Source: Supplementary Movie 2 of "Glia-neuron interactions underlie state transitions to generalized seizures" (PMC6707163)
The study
The authors image calcium in neurons and in glia in the brains of zebrafish larvae, before and after giving drugs that provoke seizures, and compare the two cell types.

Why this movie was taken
It shows the glial recording. The larva is Tg(GFAP:Gal4)nw7;Tg(UAS:GCaMP6s), with the calcium sensor GCaMP6s (green, brighter when calcium rises) in radial glia. The paper notes that this line labels only glia along the ventricles at the midline, but overlaps more with neuronal labelling elsewhere. Methods for these fish: 5 days old, paralysed, in agarose; two-photon, one plane at 24 Hz; about 3 min of baseline, then 20 mM pentylenetetrazole (PTZ, a GABA-A receptor blocker) by perfusion; 60-70 min in total. One panel. No clock or scale bar is visible in the two frames seen; playback speed and the frame at which PTZ arrives are not given.

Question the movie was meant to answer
Does calcium in the labelled cells change over the recording with PTZ, and if so when, where and how?

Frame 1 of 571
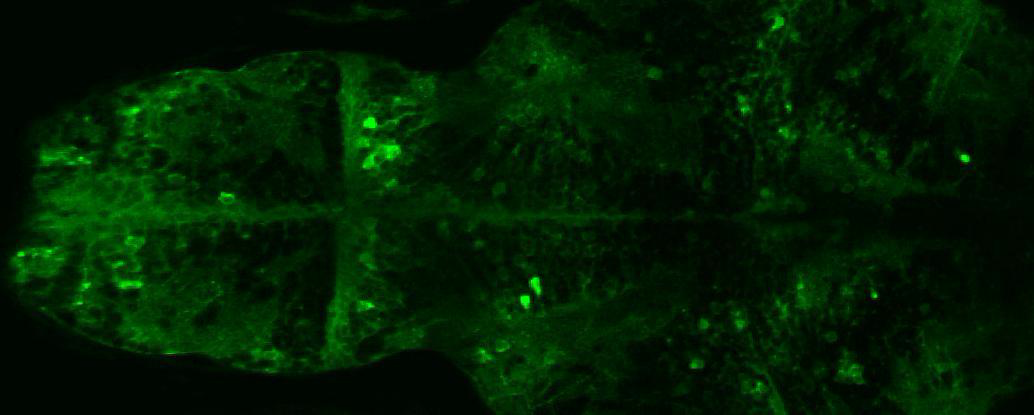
The brain of a 5-day-old larva is seen in one horizontal plane, from the paired olfactory bulbs and telencephalon back through the diencephalon and midbrain toward the hindbrain. Radial glia keep their cell bodies at the ventricles and send long processes toward the brain surface. In other work, such glia take up glutamate and potassium released by active neurons, are coupled by gap junctions, and raise calcium through store release or influx. PTZ will block GABA-A receptors, weakening inhibition so that neurons can fire together; the experiment asks whether glial calcium follows, precedes or ignores that change.

The system is probably at baseline. GCaMP6s gives a faint, continuous signal along the midline and in the transverse band behind the telencephalon, which probably marks glia lining the ventricular surfaces, and no region is uniformly bright. Scattered cells stand out, notably a cluster just behind that band and patches in the anterior forebrain. They may hold high calcium or simply express more sensor, which one frame cannot separate. Away from the midline, rounded cell bodies may be neurons, because the line is less selective there. The midline ventricular zones are therefore the safest place to read glial calcium.

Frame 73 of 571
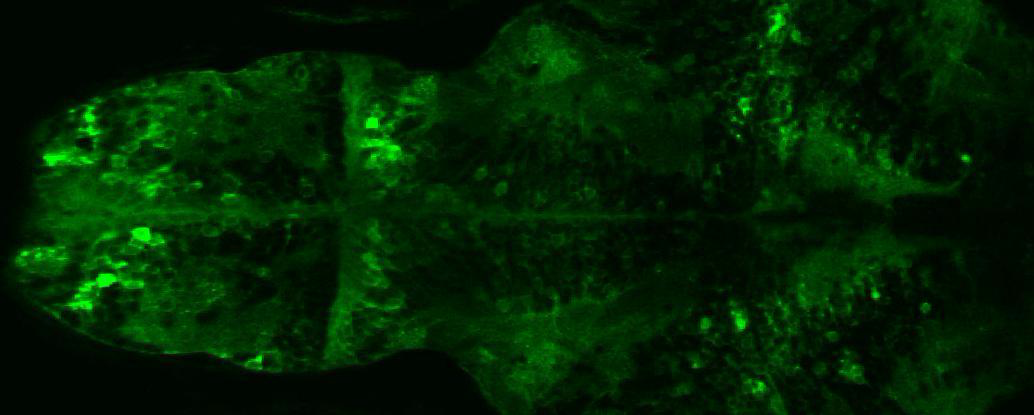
Calcium has risen in groups of cells on both sides of the forebrain, while the glia lining the midline show no matching rise. After a quiet early stretch, cells in the olfactory bulbs and anterior telencephalon brighten between frames 37 and 49, peak near frame 61 and stay high. The hindbrain cell rows and adjoining neuropil brighten on both sides over the same period, and patches of lateral midbrain neuropil follow by frame 73.

Many responding cells are round with dark nuclei and lie off the midline, so they are probably sensor-expressing neurons freed from GABAergic inhibition, although glia there cannot be excluded. If the movie samples the whole recording evenly, PTZ would have arrived before this rise. A small focal drift could expose some new cells, but not easily this sustained bilateral pattern.

The two bright midbrain cells faded by frame 13, so theirs was a calcium transient. The cluster behind the transverse band stays bright, which fits high expression or steadily high calcium.

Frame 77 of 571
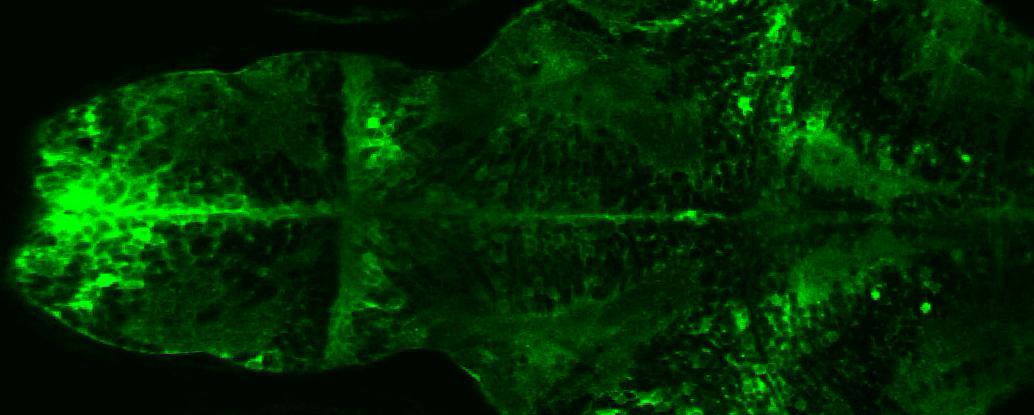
Radial glia have now joined in: calcium surges in the midline glia of the anterior forebrain and then along the ventricular midline of the midbrain, where the labelling is most selective. Neuropil comes first at full strength. At frame 75 the hindbrain neuropil more than doubles on both sides and the midbrain neuropil rises, probably a synchronous neuronal burst, while the telencephalic neuropil takes no part. At frame 76 the forebrain midline lights up together with a thin, faint line along the hindbrain midline, and by 77 the forebrain glia are intense on both sides of the midline, spreading outward as a honeycomb of processes around dark cell bodies, as the midbrain line fills in. The hindbrain line, probably also glial, has already passed its peak. Meanwhile the hindbrain, midbrain and telencephalic neuropil dims.

Potassium, glutamate or another transmitter released by the burst could drive this rise, with gap junctions helping it spread. Because the forebrain glia respond without a local neuropil burst, their signal may come from distant neurons projecting forward. However, a faint spot beside the anterior midline already appears at frame 74, so a local glial start before the burst remains possible. Bright landmark cells stay in place, which argues against a focus shift.

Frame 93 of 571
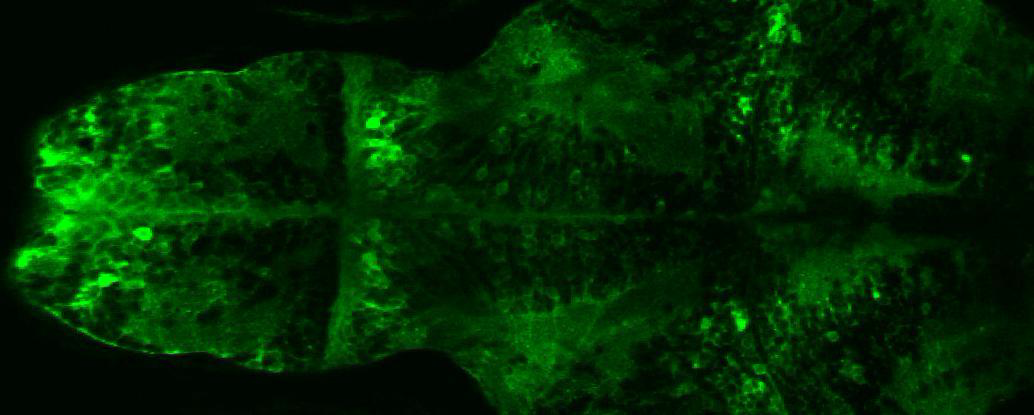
The radial glia are now clearing their calcium, and they recover region by region. The thin hindbrain midline line is gone by about frame 79. The midbrain midline and the posterior forebrain midline clear at a similar pace, both peaking near 78 and losing half of their rise by 83-84, while the anterior forebrain core is slower: it reaches half only near 87 and still holds over a quarter of its rise at 93. If the frames sample the recording evenly, this takes a minute or more. That is far slower than GCaMP6s decay, so calcium itself probably stays high, through continued release or influx against pumping back into stores and out of the cell.

Neuropil behaves differently. Telencephalic neuropil recovers from about frame 80, but hindbrain neuropil stays low until about 88, then brightens again on both sides by 93, with a slight rise in lateral midbrain neuropil. Neuronal activity is probably returning after a post-burst depression, without another synchronous flare. One round cell beside the forebrain midline stays bright as surrounding glia dim, so it is regulated separately. Hindbrain details shift slightly, so small focal changes may contribute there.

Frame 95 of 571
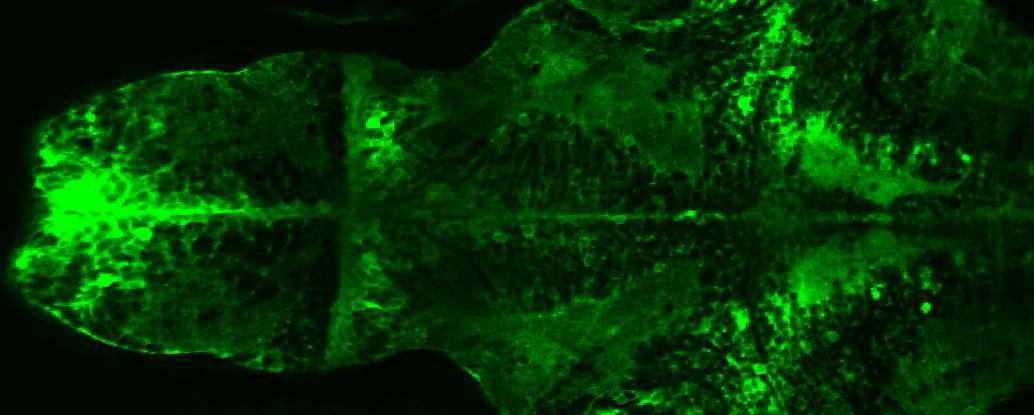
The brain repeats its earlier sequence: a neuronal burst, then a surge in radial glia, so the glia had recovered enough to respond again. At frame 94 hindbrain neuropil and adjoining cell rows flare on both sides, with a weaker rise in midbrain neuropil, while the midline glia barely change. At 95 calcium jumps in the anterior forebrain midline glia and extends back along the midline, and the midbrain and hindbrain ventricular midline brightens more thinly. Hindbrain, midbrain and telencephalic neuropil are already dimming.

This second pairing supports burst-released potassium, glutamate or another transmitter as the trigger, and no distinct new glial spot precedes this burst, which weakens the idea of a local glial start. Order alone does not prove cause. The forebrain glia, still partly raised, again respond most strongly, so local sensitivity or sensor level probably matters. Some cells change between 93 and 94, suggesting a slight focal shift, but landmarks match between 94 and 95, when the glia surge.

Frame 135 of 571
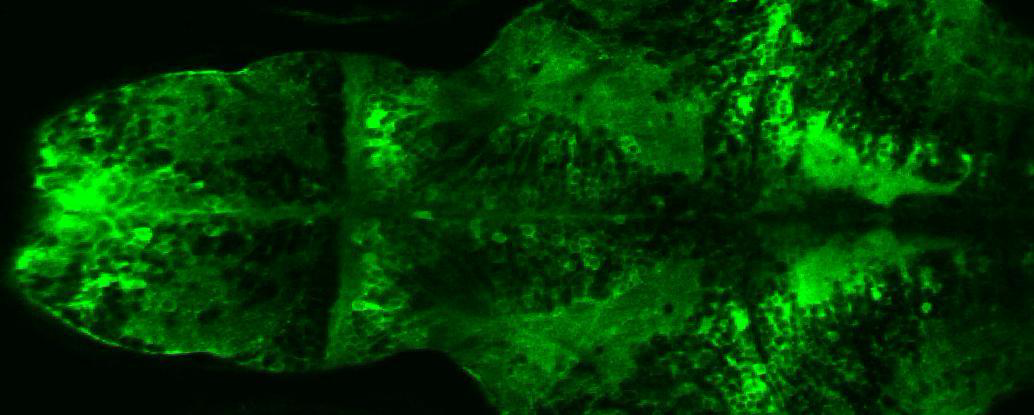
The brain has settled into a repeating cycle, in which glial calcium is high while hindbrain neuropil is depressed, then clears as the neuropil recovers. After the burst at 94-95, hindbrain neuropil is dim by 102 while the anterior forebrain glia stay bright, and the midbrain midline fades by 108. A third burst begins at 115, peaks at 116 in hindbrain and midbrain neuropil, and draws a third glial surge: the hindbrain and midbrain midline jump at 117, together with the forebrain midline, and the forebrain and midbrain glia peak near 119 while the hindbrain line has already faded. By 122 the hindbrain neuropil is dim again with glia still high.

By 135 the midbrain midline has largely cleared and a fourth burst is at full strength, since hindbrain neuropil more than doubles in one frame and midbrain neuropil rises with it, with round cells beside the midbrain midline. The telencephalic neuropil again stays out of the burst.

The neuropil depression could reflect transmitter depletion, inactivated channels or potassium-driven afterhyperpolarisation; glial uptake or adenosine could contribute, but the alternation alone cannot show it. The anterior forebrain glia again recover last, each burst finding them more raised than the first did.

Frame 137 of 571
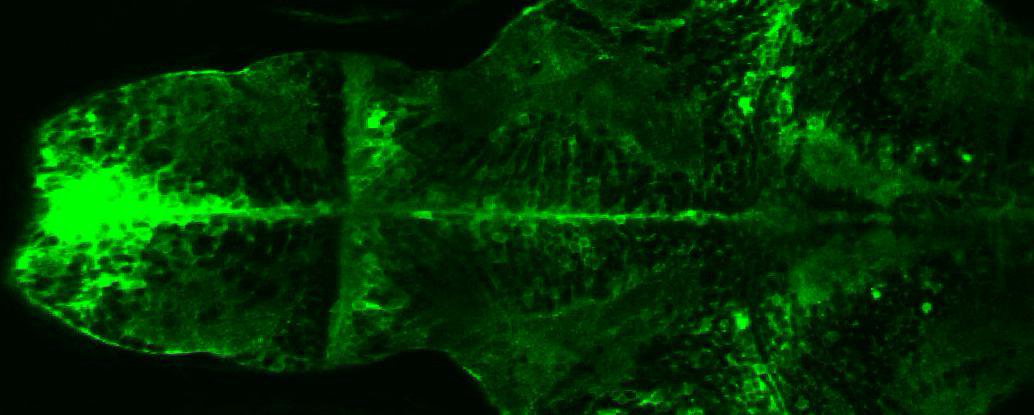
The burst at frame 135 has given way to the fourth glial surge. At 136 calcium jumps in the anterior forebrain midline glia, and separate stretches of the posterior midbrain and hindbrain midline light up too. By 137 the midbrain stretches have joined into a continuous line reaching further forward, and fine processes running sideways from it stand out, probably radial glial fibres carrying the rise outward, partly unmasked as the neuropil darkens. The hindbrain midline stays faint but rises sharply for its resting level; it is strongest at 136 and already fading at 137, as the midbrain is still building.

Neuropil again moves the opposite way, with telencephalon and midbrain already dim at 136 and the hindbrain fading mostly by 137. Glia therefore rise while hindbrain activity, or its residual calcium, is still winding down.

The scattered starts suggest glia respond locally to transmitter or potassium, with gap junctions perhaps filling the gaps; a fast wave between frames remains possible. Surges recur every 19-22 frames, roughly two minutes if sampling is even, which may reflect the time neurons need to recover.

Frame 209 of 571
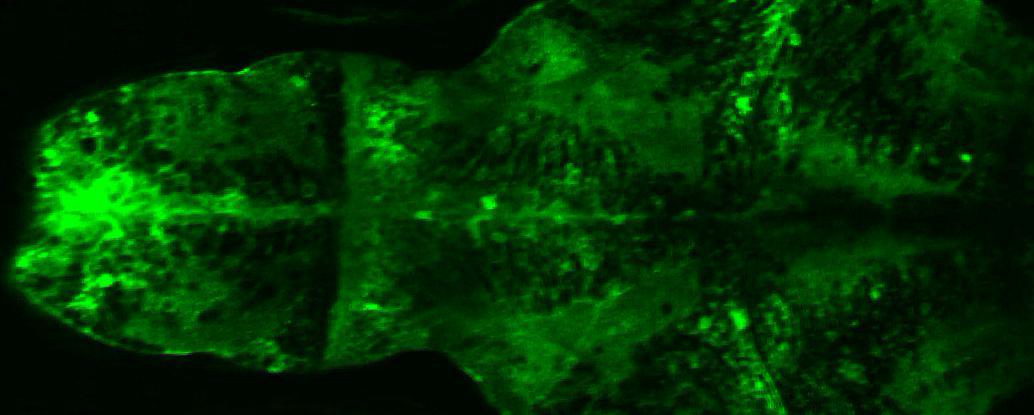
The seizure cycle keeps running, and the radial glia still answer each large burst, but smaller neuronal episodes now appear between them. Midbrain and hindbrain neuropil flares weakly at frames 141-142 without interrupting glial clearance. A full burst builds at 159, peaks at 160, and draws a fifth surge, with the forebrain midline rising from 160 and the midbrain midline jumping at 161; this is the strongest so far along both midlines. A moderate burst at 184-185, about two thirds as bright in the hindbrain, draws only a small, slower rise in forebrain and midbrain glia by 187-188 and no hindbrain midline line. Activity then climbs from 190 to a full burst at 193, followed by a sixth full surge at 194-197. By 209 another moderate flare passes while glia go on clearing.

The glial response is therefore graded with the burst rather than all-or-none. Full surges are now spaced about 25 and then 33 frames apart, with the partial one in between, so the rhythm is loosening.

Forebrain glia do not fully clear between rounds and remain strongly raised at 209, probably because release or influx keeps offsetting pumping; the midbrain midline also stays above its earlier troughs. A few cells beside the midbrain midline remain bright from 173 through both phases, suggesting sustained calcium, though a slow plane shift could have exposed them.

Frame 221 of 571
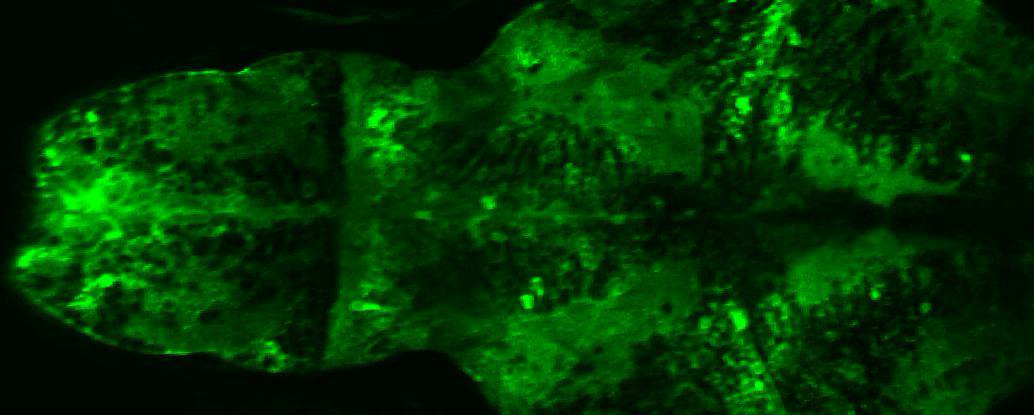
Neurons in the hindbrain and midbrain now fire in brief, bilateral episodes, while the radial glia keep clearing calcium. Hindbrain neuropil and the lateral midbrain are dim at frame 212, flare together at 215-216, fall back by 217-219, then flare again at 221 to a similar height. Forebrain midline glia, changing only slowly over those frames, rule out a general brightness change.

The flare at 215 draws no glial surge, although glia in earlier rounds rose within about a frame of a large burst. Forebrain glia instead decline gradually, and the midbrain midline only drifts down. Neuronal activity alone is therefore not enough. The flare is about as bright in the hindbrain as the moderate one that drew a small glial rise at 184, so size of the burst cannot be the whole explanation: glia may need a larger or wider burst that raises potassium or transmitter past a variable threshold, or they may still be partly refractory. Whether 221 will trigger them is not yet visible.

A few round cells lateral to the midbrain midline also brighten at 221, probably neurons recruited to this episode.

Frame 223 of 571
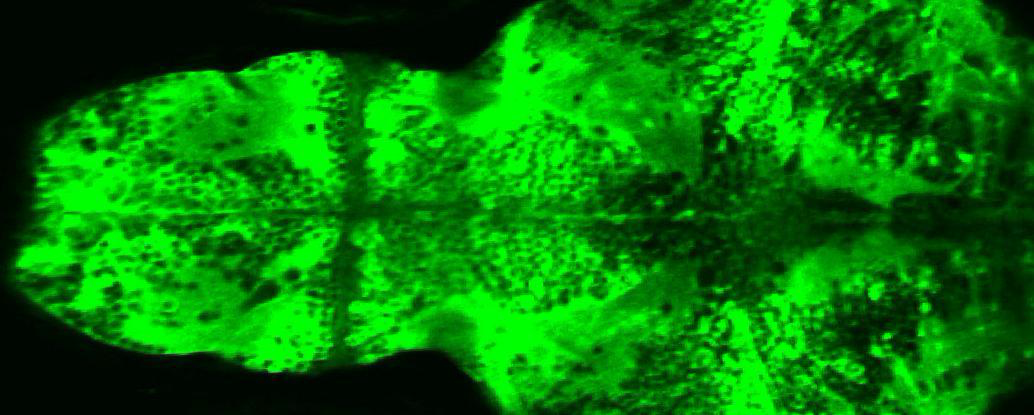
The episode at 221 was the leading edge of something new: a seizure that has generalised to nearly the whole brain, where earlier bursts were strongest in the hindbrain and spared the telencephalon. At 222 the hindbrain cell rows flare hardest and midbrain neuropil is almost as bright, while ring-shaped midbrain cells and the back of the telencephalon join; the telencephalon as a whole follows about a frame later. By 223 the telencephalon, midbrain cells and lateral neuropil reach or exceed the display limit on both sides. Many responders are round with dark nuclei and lie off the midline, so they are probably mostly neurons, recruiting each other once GABA-A inhibition no longer contains the spread. This back-to-front recruitment is the reverse of the anterior-to-posterior spread reported for PTZ seizures in other larvae (PMC6424556), so the route may differ between fish or imaging planes.

The midline glia lag. At 222 the forebrain midline is little changed and the midbrain midline is barely visible; at 223 both show a thin bright line, the start of a surge, although bright neighbours and saturation obscure it. The transverse band behind the telencephalon also lags the cells on either side of it, as expected if it is ventricular glia. Landmark cells stay put, so focal drift cannot explain this.

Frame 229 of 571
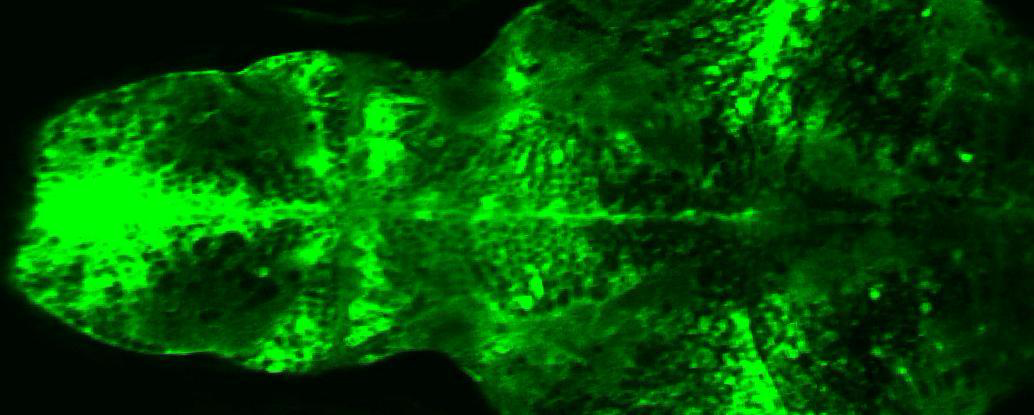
The radial glia answered the generalised seizure, and neuronal activity then shut down around them. At frame 224 calcium surges on both sides of the anterior forebrain midline, continuing the thin line at 223, and the glia hold this peak through 229 (off the display scale at the anterior core). The midbrain midline glia reach their highest level so far and stand out more as their surroundings darken. The hindbrain midline shows a faint line too, which lasts longer than in earlier bursts and is fading by 229.

Telencephalic neuropil fades first, from about 225, and has lost half its signal by 227; midbrain and hindbrain neuropil fall together about a frame later, mainly from 227 to 229. Earlier bursts dimmed almost as soon as glia rose; here the two overlap for several frames, roughly half a minute if sampling is even, so glial calcium does not stop firing at once. Glial uptake or adenosine might help end it, but neuronal exhaustion would look the same.

That this seizure triggered glia when 215 did not fits a threshold, though refractory recovery remains possible. Hindbrain rows, cells at the back of the telencephalon and some midbrain cells stay bright, so their calcium outlasts the neuropil's.

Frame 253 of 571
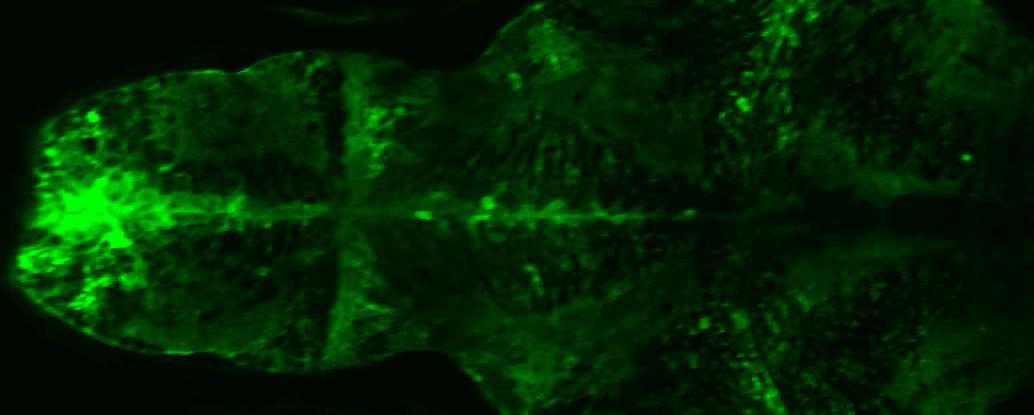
The brain is in a deep post-seizure depression, and the radial glia clear their calcium slowly within it. Midbrain and hindbrain neuropil is dark by frame 233, and most recruited cells behind the telencephalon fade by 237. The forebrain midline glia shrink back gradually through 253, leaving a bright core at the front, while the midbrain midline thins to a weaker line with a few bright cells along it.

From 245 to 249 neuropil on both sides of the midbrain and hindbrain recovers faintly, then sags by 253, with no new glial surge seen. About 30 frames after the generalised seizure, activity is weaker than the hindbrain was roughly 20 frames after earlier bursts. A larger seizure probably left neurons more exhausted, or raised adenosine further; the glia's own contribution cannot be separated here.

The cluster behind the transverse band has dimmed strongly, so its earlier brightness was not just high sensor expression.

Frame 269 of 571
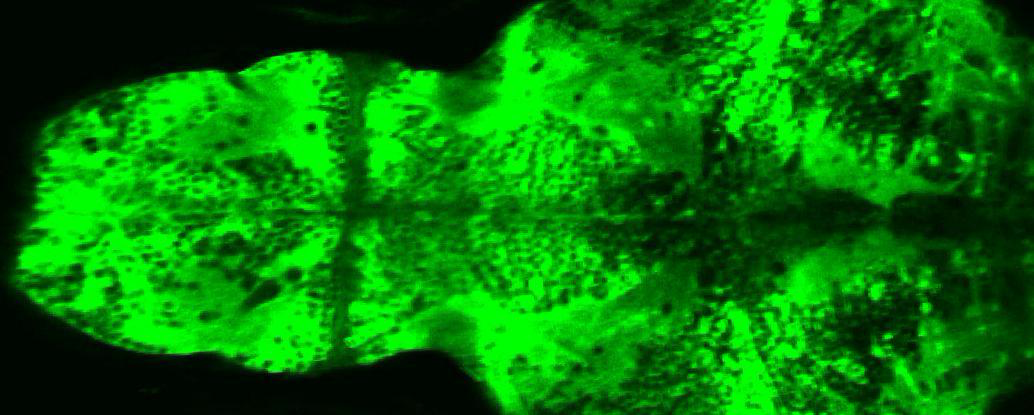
The brain breaks from post-seizure quiet into a second generalised seizure, again with neurons ahead of the midline glia. Midbrain and hindbrain neuropil first rises on both sides in growing episodes near frames 257-258 and 262-263, then is dim again at 266, while the telencephalon shows almost no build-up. At 267 the hindbrain flares hardest, the midbrain follows and the telencephalon has only begun to rise; by 268-269 calcium is near or past the display limit across all three, mostly around dark nuclei off the midline, so probably in neurons recruiting one another without GABA-A inhibition. As in the first generalised seizure, the telencephalon joins last.

The midline glia are only starting to rise at 269, and bright surroundings hide much of it. A small glial rise came earlier: after the episode at 262-263 the midbrain midline and anterior forebrain core brightened slightly between 264 and 266, though the weaker episode at 257 drew nothing clear. This small answer to a moderate burst fits a response graded with the burst, and a mildly raised glial calcium therefore preceded this seizure, although the order alone does not show that it helped cause it.

The network, dim at 266, ignited within two frames, so quiet neuropil need not mean exhausted neurons.

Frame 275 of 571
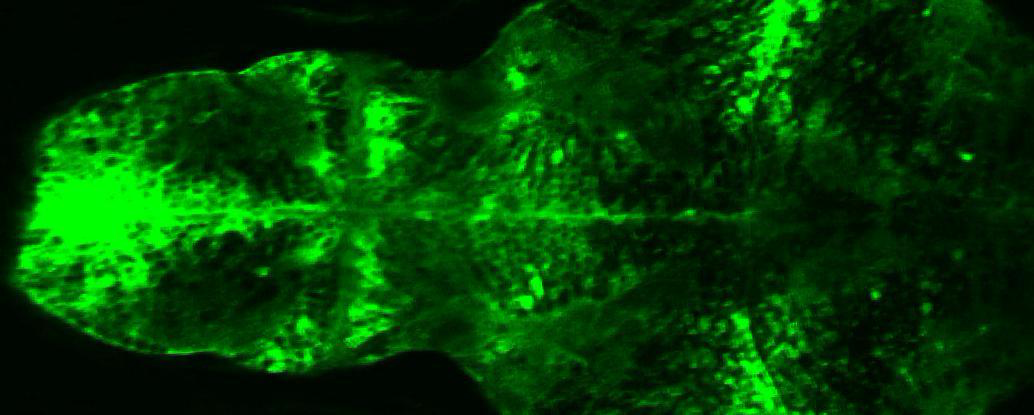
The radial glia follow the second generalised seizure much as they followed the first, and neuronal activity again shuts down soonest in the telencephalon. Calcium builds along the forebrain and midbrain midlines together from frame 269 and both peak near 272-273, when the anterior forebrain merges into a saturated core. The midline glia remain high at 275, but their peak beyond that core is somewhat lower than in the first generalised seizure. The hindbrain midline now shows almost no line.

Telencephalic neuropil dims from 270-271, has lost half its signal by 272 and is dim by 274. Midbrain and hindbrain neuropil fall together about a frame later and are dim by 275. The telencephalon, beside the strongest glial response, stops first, which would suit local glial uptake or adenosine release. Yet the hindbrain also quiets with almost no midline glial rise, so neuronal exhaustion or glia not read here could suffice.

Hindbrain rows, cells behind the transverse band and some midbrain cells again keep high calcium. The telencephalon joined last and stopped first in both generalised seizures so far, which suggests that regional properties, rather than chance, set its part in them.

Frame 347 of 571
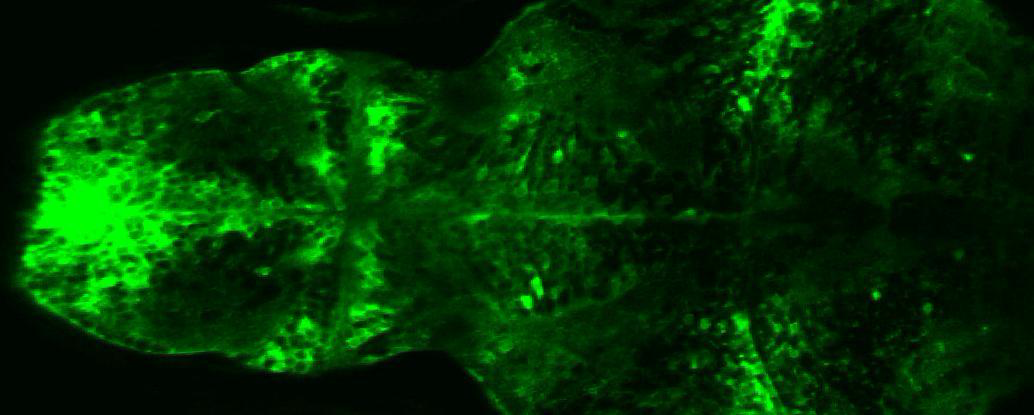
The brain enters a run of closely spaced seizures. Generalised events recur at frames 276-278, 297-299 and 341-343, the third to fifth so far, with midbrain-hindbrain bursts every 4-7 frames for much of the interval from 282 to 328 in which the telencephalon joins weakly or not at all. Each generalised event starts in hindbrain and midbrain neuropil and takes in the telencephalon about a frame later.

The third begins while the forebrain glia are still saturated and the fourth while they are strongly raised, so raised glial calcium does not by itself prevent a seizure. Conversely, the third adds almost nothing to the midline signal, perhaps because the glia were near their ceiling. The 297 event draws a moderate forebrain surge; the bursts at 282, 289, 304 and 308 draw no clear new one, although their hindbrain flares are as bright as those that triggered full surges early on.

Bursts then weaken, and from about 329 to 340 the brain is nearly quiet and the forebrain core falls to its lowest level since the first surges: given longer quiet, pumping wins. The seizure at 341-343 then follows low glial calcium, and the core surges again by 345-346 and is bright at 347 amid dark neuropil. The midbrain midline responds only weakly this time. A slow plane shift may add to that. Unequal gaps suggest variable ignition rather than a fixed clock.

